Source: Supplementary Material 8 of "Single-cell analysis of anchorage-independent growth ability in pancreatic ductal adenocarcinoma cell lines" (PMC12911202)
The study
The authors place single cells of eight human pancreatic ductal adenocarcinoma (PDAC) lines, five epithelial-type (PK-8, PK-45P, PK-59, PK-1, T3M-4) and three mesenchymal-type (PANC-1, KP4, MIA PaCa-2), in low-attachment microwells and follow each cell by time-lapse.

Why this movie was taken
It appears to be one of a set of time-lapse recordings of the lines. The file has no descriptive caption and the frames do not name the line; from file order it is probably a mesenchymal-type line, but this is unsure. One grey-scale field is shown, with no fluorescent marker described. The grid is the microwell array: each well is 50 µm in diameter and depth, coated with MPC polymer to prevent attachment, with holes in its bottom for draining medium during seeding. Wells share medium but walls separate them. Not every well holds a cell. Imaging used a 10x objective, every 15 min; the printed clock runs from 0h00m to 61h00m. No scale bar.

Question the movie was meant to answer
What does each single cell do over about 60 h without attachment, and does the number of cells in its well change?

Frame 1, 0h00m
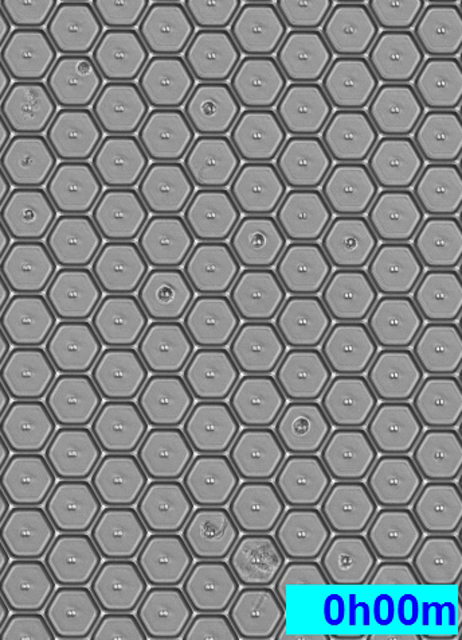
Pancreatic cancer cells are being held singly without a surface to grip, which removes a survival cue most epithelial cells need. In attached cells, integrins bound to matrix signal through FAK and Src to the ERK and AKT pathways, supporting survival and entry into the cell cycle; without that input, normal epithelial cells typically die by anoikis. PDAC cells usually carry oncogenic KRAS, which can partly substitute for it. The MPC coating resists protein adsorption and so denies integrins a footing, while the walls block contact with neighbours, though secreted factors could still pass through the shared medium. Each occupied well therefore asks whether one cell can survive, and divide, on its own signalling.

At the start most wells are empty, showing only the paired bright spots of their drain holes. About eight hold a single compact body, and the clearest are round, smooth-edged cells some 15–20 µm across, with no spread lamella, as expected when cortical tension goes unopposed by adhesion. A few bodies are smaller or ragged and may already be damaged. Several other wells contain diffuse granular material, probably debris from lysed cells, that should not be counted as live cells. No division can be judged yet; one cell per well is the baseline.

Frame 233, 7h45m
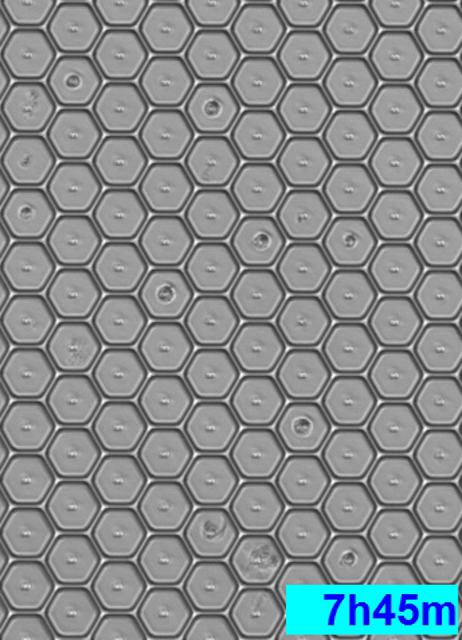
The suspended cells are holding on as singles: all of the clearly round bodies persist, and no well has gained a cell. Nearly eight hours is shorter than a typical cancer cell cycle, so the lack of division does not yet indicate arrest, and survival this early does not rule out later anoikis.

The cell that began against its well wall lies at the centre by 1h15m and stays there, which fits sinking to the floor better than crawling. The cell in the upper-middle well becomes lobed and off-centre around 3h45m, then is round again by 5h00m. That recovery argues against lysis, and the single body left argues against completed division. Probably its contractile actomyosin cortex pushed out blebs and pulled them back, though 10x optics cannot confirm this. The smaller cells toward the right also change outline, but their health remains uncertain.

Granular material appearing in a formerly empty well by 1h15m is probably settled debris. A slight focus shift prevents reading darker interiors as a cell change.

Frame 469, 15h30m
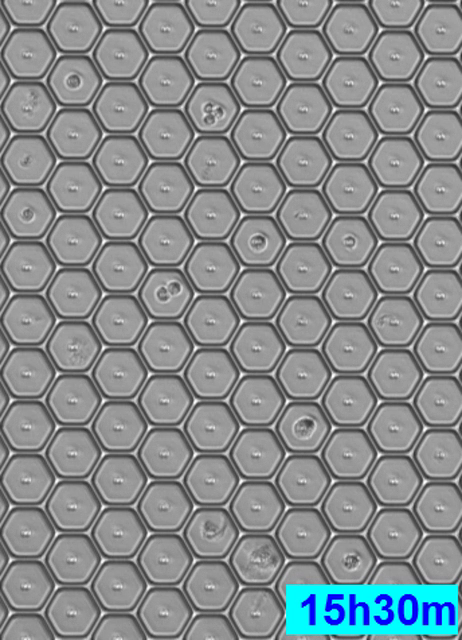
Two of the suspended cells have now cleaved, the first changes in number per well. The upper-middle cell is one round body at 9h00m and three lobed bodies by 9h15m, which settle into three rounder, discrete ones by 11h45m. Three bodies within a single 15-minute interval means one cleavage event, not two successive divisions. A tripolar mitosis, known in cancer cells with extra centrosomes, is the likeliest reading; apoptotic fragmentation is not excluded, although the bodies stay discrete for hours.

The cell in the well left of centre is single at 12h30m and two similar bodies by 12h45m, still paired and smooth-edged at 15h30m. That fits an ordinary mitosis with full furrowing, so this cell evidently did not need a surface to ingress its furrow. The final cut is another matter: in other work, detached non-transformed cells furrow but stay bilobed on an uncut bridge, whereas active Ras restores abscission (PMC6702736). The cell may also have passed the G1 restriction point before detachment, so one division does not yet show anchorage-independent cycling.

The lower-right-of-centre cell has been oval since 14h00m and is slightly larger, but shows no furrow. The other round cells remain single.

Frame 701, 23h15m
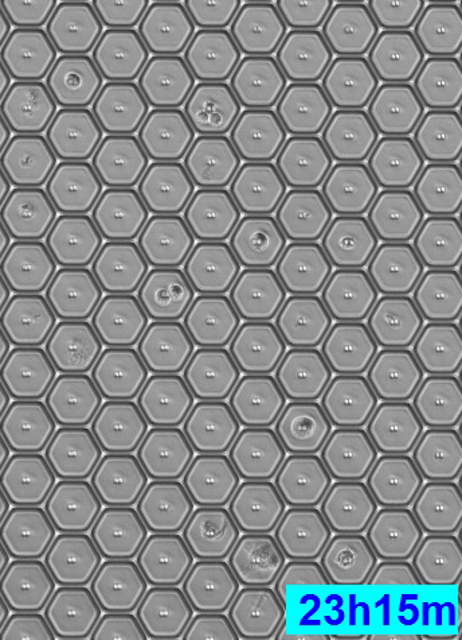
The suspended population is now splitting by fate: one cell appears to have died, while the divided wells hold their numbers. The small cell at the left edge still has a rounded rim at 20h15m, but by 20h30m it has lost it, and it stays a granular remnant. Loss of the rim within one 15-minute interval, with no obvious blebbing or lobing beforehand, fits rupture of the membrane. Anoikis ending in secondary lysis is possible, but nothing here reports caspases, and damage from seeding could also end this way.

The left-of-centre daughters stay as two and in contact while the pair turns within its well. Probably cadherin contacts or an uncut midbody bridge hold them together; drift may turn them. The three upper-middle bodies also rearrange without dispersing or shrinking obviously, which makes multipolar division more plausible than apoptotic fragmentation but does not prove it.

The lower-right-of-centre cell is round again by 16h45m and single. It never showed a furrow while oval, so that phase is weak evidence for a division attempt. The cell is widening, however, as is the lower-right cell, while the upper-left cell in the same frames keeps its diameter, so these two are probably growing. A focus shift sharpens the drain holes from 22h00m, so the bright spots over cells are not organelles.

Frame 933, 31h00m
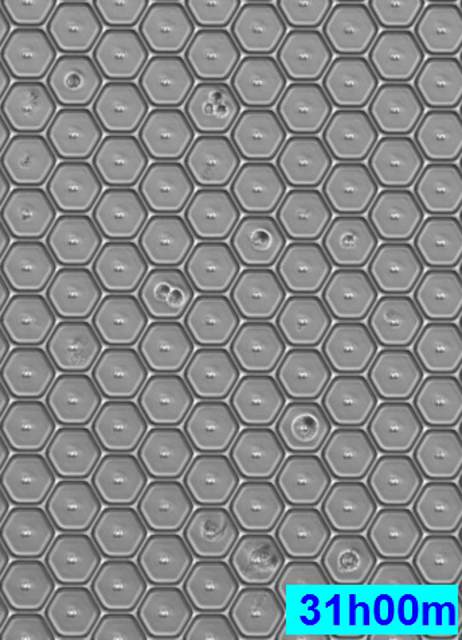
The suspended cells are holding their number while some of them grow: I see no convincing new division, and no clearly round cell breaks down. The left-of-centre daughters are still two smooth-edged bodies about 18 h after they appeared, so the first division left cells that can persist unattached. They have not re-divided, but PDAC lines often take a day or more per cycle, so this could be a long G1 as easily as arrest.

The pair and the upper-middle trio keep changing orientation while their members stay together. Contact this lasting favours cohesion, though a small well also keeps cells close; the turning shows no steady direction, so passive tumbling could explain it. The trio's discrete bodies after nearly 22 h further weaken apoptotic fragmentation.

The lower-right-of-centre cell and the lower-right cell are each about 40% wider than at the start, nearly threefold in volume if spherical, while the upper-left cell has kept its diameter in the same frames. Focus therefore does not explain the gain: two undivided cells are making mass without attachment, probably through growth-factor and KRAS-driven mTOR signalling. The central cell has grown a little and puts out small protrusions again and again from 24h45m, each soon withdrawn, which fits blebbing by a living cortex. The left-edge remnant never regains a rim, supporting death.

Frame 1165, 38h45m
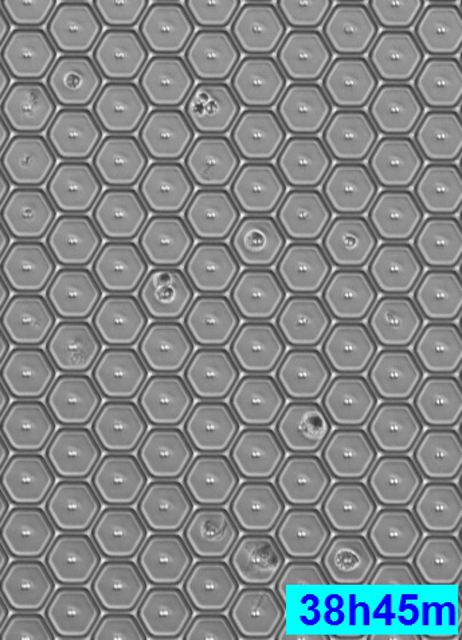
The large lower-right-of-centre cell has apparently tried to divide and failed. It is one round body through 32h00m, four lobes spread across the well at 32h15m, three unequal lobes at 32h30m and a single large body again by 32h45m. Reversal within half an hour fits multipolar furrowing that regressed before abscission, leaving one probably multinucleate cell; violent blebbing could look similar, and nuclei cannot be counted here. In other confined cancer cells, multi-daughter cleavages have been seen to re-fuse in this way (PMC3382600). The cell had roughly tripled its volume beforehand, so it was probably already polyploid or had at least grown through a long cycle, and extra centrosomes would favour a four-way split. If so, this cell still cycles unattached, and the stable well count hides it. Adhesion signals aid the final cut in other cells; whether the lasting pair has made that cut cannot be seen.

The pair remains two. The trio keeps rearranging, with no lasting fourth body certain. The lower-right cell throws out one-sided protrusions repeatedly, at 31h45m, 34h00m, 35h30m and 37h00m, and is rounded again soon after each. Such fast recovery, in a cell that has been growing, favours large blebs driven by cortical contraction over early damage, despite its coarse texture.

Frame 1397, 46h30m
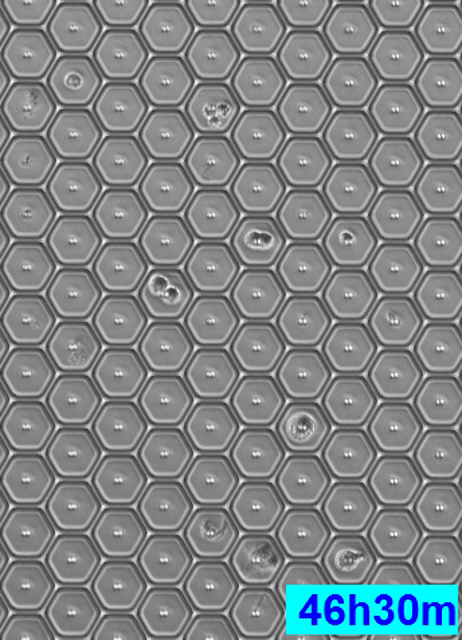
The central cell has now divided without attachment, giving the array a second two-way division. It is one body, slightly oval, at 42h00m and two similar, smooth-edged bodies by 42h15m, which fits mitosis with furrowing complete or nearly so. S, G2 and M together usually take well under a day, so a cell dividing after about 42 h in suspension probably crossed G1/S there, perhaps on oncogenic KRAS signalling. It had also widened by about a quarter since the start, close to a doubling of volume if spherical, as expected of a cell growing through a whole cycle. This is stronger evidence of anchorage-independent cycling than the 12 h division, although a long G2 arrest could also explain it.

The new daughters draw closer from about 44h00m, sharing an oval outline by 46h30m. Suspended sister cells commonly press together in this way in other lines (PMC3741384), but furrow regression cannot yet be excluded.

The older pair remains two, about 34 h after it formed, and the trio opens briefly into a chain around 42h00m without a certain gain. The large cell stays single, with no new division attempt seen. The lower-right cell elongates at 41h15m and pushes out lateral protrusions at 45h00m and 46h30m, the earlier ones fully withdrawn, so blebbing remains likely, with neither death nor division established.

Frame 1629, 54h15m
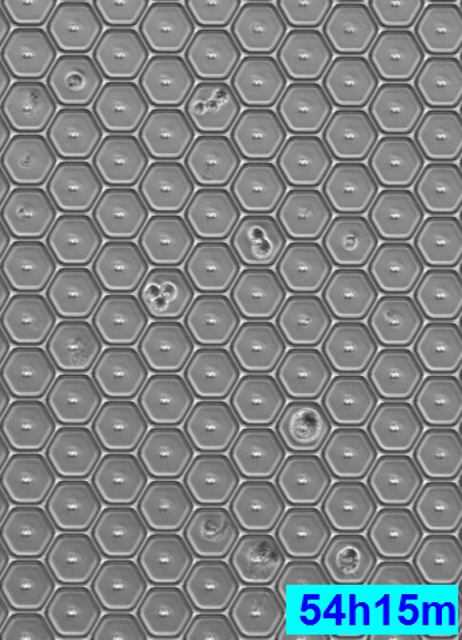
A daughter in the left-of-centre well appears to have divided, so one lineage has now probably run a complete cell cycle without attachment. The well holds two round bodies at 53h30m; at 53h45m one of them is drawn out into two ends while the other stays round, and from 54h00m there are three discrete, smooth-edged bodies. The parent daughter was itself born in suspension at 12h45m, so its whole G1, S and G2 passed there, and a G1/S commitment made before detachment cannot explain this division. Oncogenic KRAS signalling probably supplied the drive. The roughly 41 h cycle seems slow. The sister has not divided yet, which suggests that the two are separate cells or at least not in one mitotic cytoplasm. A large bleb could mimic a third cell, so it needs to persist.

The central daughters remain two distinct lobes about 12 h after division, which weakens furrow regression. The upper-middle trio stretches from a cluster into a chain while staying joined, with no clear gain. The large cell stays single, changing only between round and oval. The lower-right cell throws out large one-sided protrusions at 47h30m, 51h00m, 53h15m and 54h00m and is compact again soon after each, so it is alive and strongly contractile, although it has not divided.

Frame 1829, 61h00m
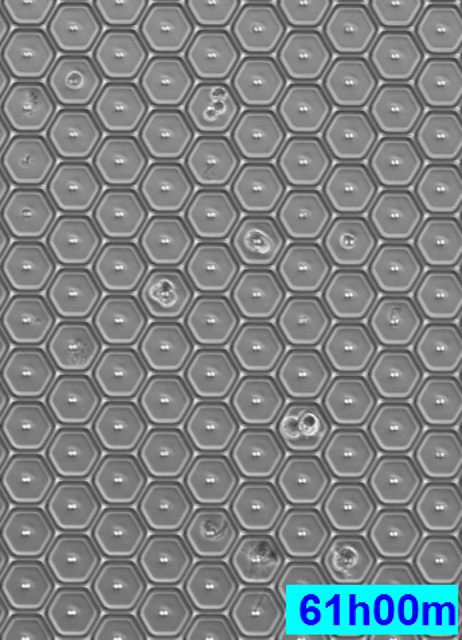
Three suspended cells enter what look like divisions in the last hours, and they end differently. In the left-of-centre well the larger, undivided sister appears to split at 56h00m, when four lobes are visible, only about two hours after its sibling; the cluster then packs tightly, with three or more lobes showing, so four cells are likely but not certain. Near-synchrony after about 43 h suggests the sisters kept similar cycle lengths.

The lower-right cell stops blebbing and becomes a smooth sphere from about 57h00m to 57h45m, as a cell rounding for mitosis would, is thrown across the well at 58h00m, shows two to three lobes until 58h45m, and is one body again by 59h30m. That fits failed cytokinesis, though extreme blebbing could mimic it.

The large cell, about 1.7 times its starting width, carries a side lobe from 59h00m, is violently distorted at 60h00m, shows about four lobes at 60h30m and two round bodies at 61h00m. Together those two look less than half its earlier volume, so hidden lobes, loss of material or the start of death must be weighed against division.

The central pair looks like one round body at 58h30m, two lobes again until about 59h15m, then an oval with curved internal edges. The return to two argues against fusion at 58h30m; stacking, compaction or one cell entering the other remain possible. The upper-middle trio persists, while the upper-left cell neither divides nor widens.

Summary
Pancreatic cancer cells kept from adhering lose integrin signals, so each must survive and cycle on its own drive, probably oncogenic KRAS, plus factors in the shared medium. Eight compact bodies started alone, and their fates diverged. The left-of-centre cell divided by 12h45m; one daughter divided again by 54h00m, and the other probably did at 56h00m, before the cluster packed together. The upper-middle cell became three bodies within 15 minutes, by 9h15m, and these persisted. The central cell nearly doubled its volume, then split into two by 42h15m; its daughters became hard to separate from 58h30m. The large lower-right-of-centre cell roughly tripled its volume, was four-lobed at 32h15m, single again by 32h45m, kept growing, became multilobed again from 60h00m and ended as two smaller bodies. The lower-right cell grew and blebbed, rounded up, became two- to three-lobed at 58h15m to 58h45m, and was single again by 59h30m. The left-edge cell lost its rim at 20h30m and probably died. The upper-left cell and the small right-hand body stayed single and did not clearly grow. Losing attachment thus allowed proliferation, growth with faulty division, survival without division, or death.

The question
Largely answered for body counts. Number rises and stays up in three of eight wells: left-of-centre, one to two (12h45m) to three (54h00m) and probably four (56h00m); upper-middle, one to three (9h15m, still three at 61h00m); central, one to two (42h15m), final count uncertain. It rises only briefly in the lower-right well (58h15m to 58h45m) and at 32h15m in the large cell's well, which holds two bodies of unknown fate at 61h00m. Two wells keep one body (upper-left, right-hand), and one loses its probable live cell (20h30m). Live-cell counts are less clear: no nuclear or viability marker is described, and touching bodies may still share a bridge, since detached non-transformed cells stay bilobed unless active Ras restores abscission (PMC6702736). With eight cells and an unnamed line, this movie cannot give a reliable rate or compare lines.

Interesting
First, two cells that grew well beyond their starting size became multilobed and returned to one body within about half an hour to an hour and a half, suggesting failed, sometimes multipolar, cytokinesis, so stable counts may hide cycling and polyploidy. Moderately sure; violent blebbing is the alternative. H2B and centrosome reporters, with attached controls, would test it and show whether detachment raises the failure rate.

Second, the upper-middle cell became three lasting bodies in one step. This fits a tripolar mitosis, perhaps yielding aneuploid daughters; another recording in the set also shows one cell become three, over at most half an hour. Moderately sure; fragmentation remains possible. Imaging chromosomes and spindle, then caspase activity and DNA content, would decide.

Third, the central daughters came to look like one body after about 16 h as two, briefly separated, then merged in outline again. Two other recordings in the set show pairs becoming a single round outline for hours. Compaction, stacking, fusion, late furrow regression, or entosis, in which one cell enters another and which is found in human PDAC (PMC7452867), could explain it. Low confidence in any one. Confocal membrane and nuclear imaging would distinguish them; cadherin blockade or ROCK inhibition would test mechanism.

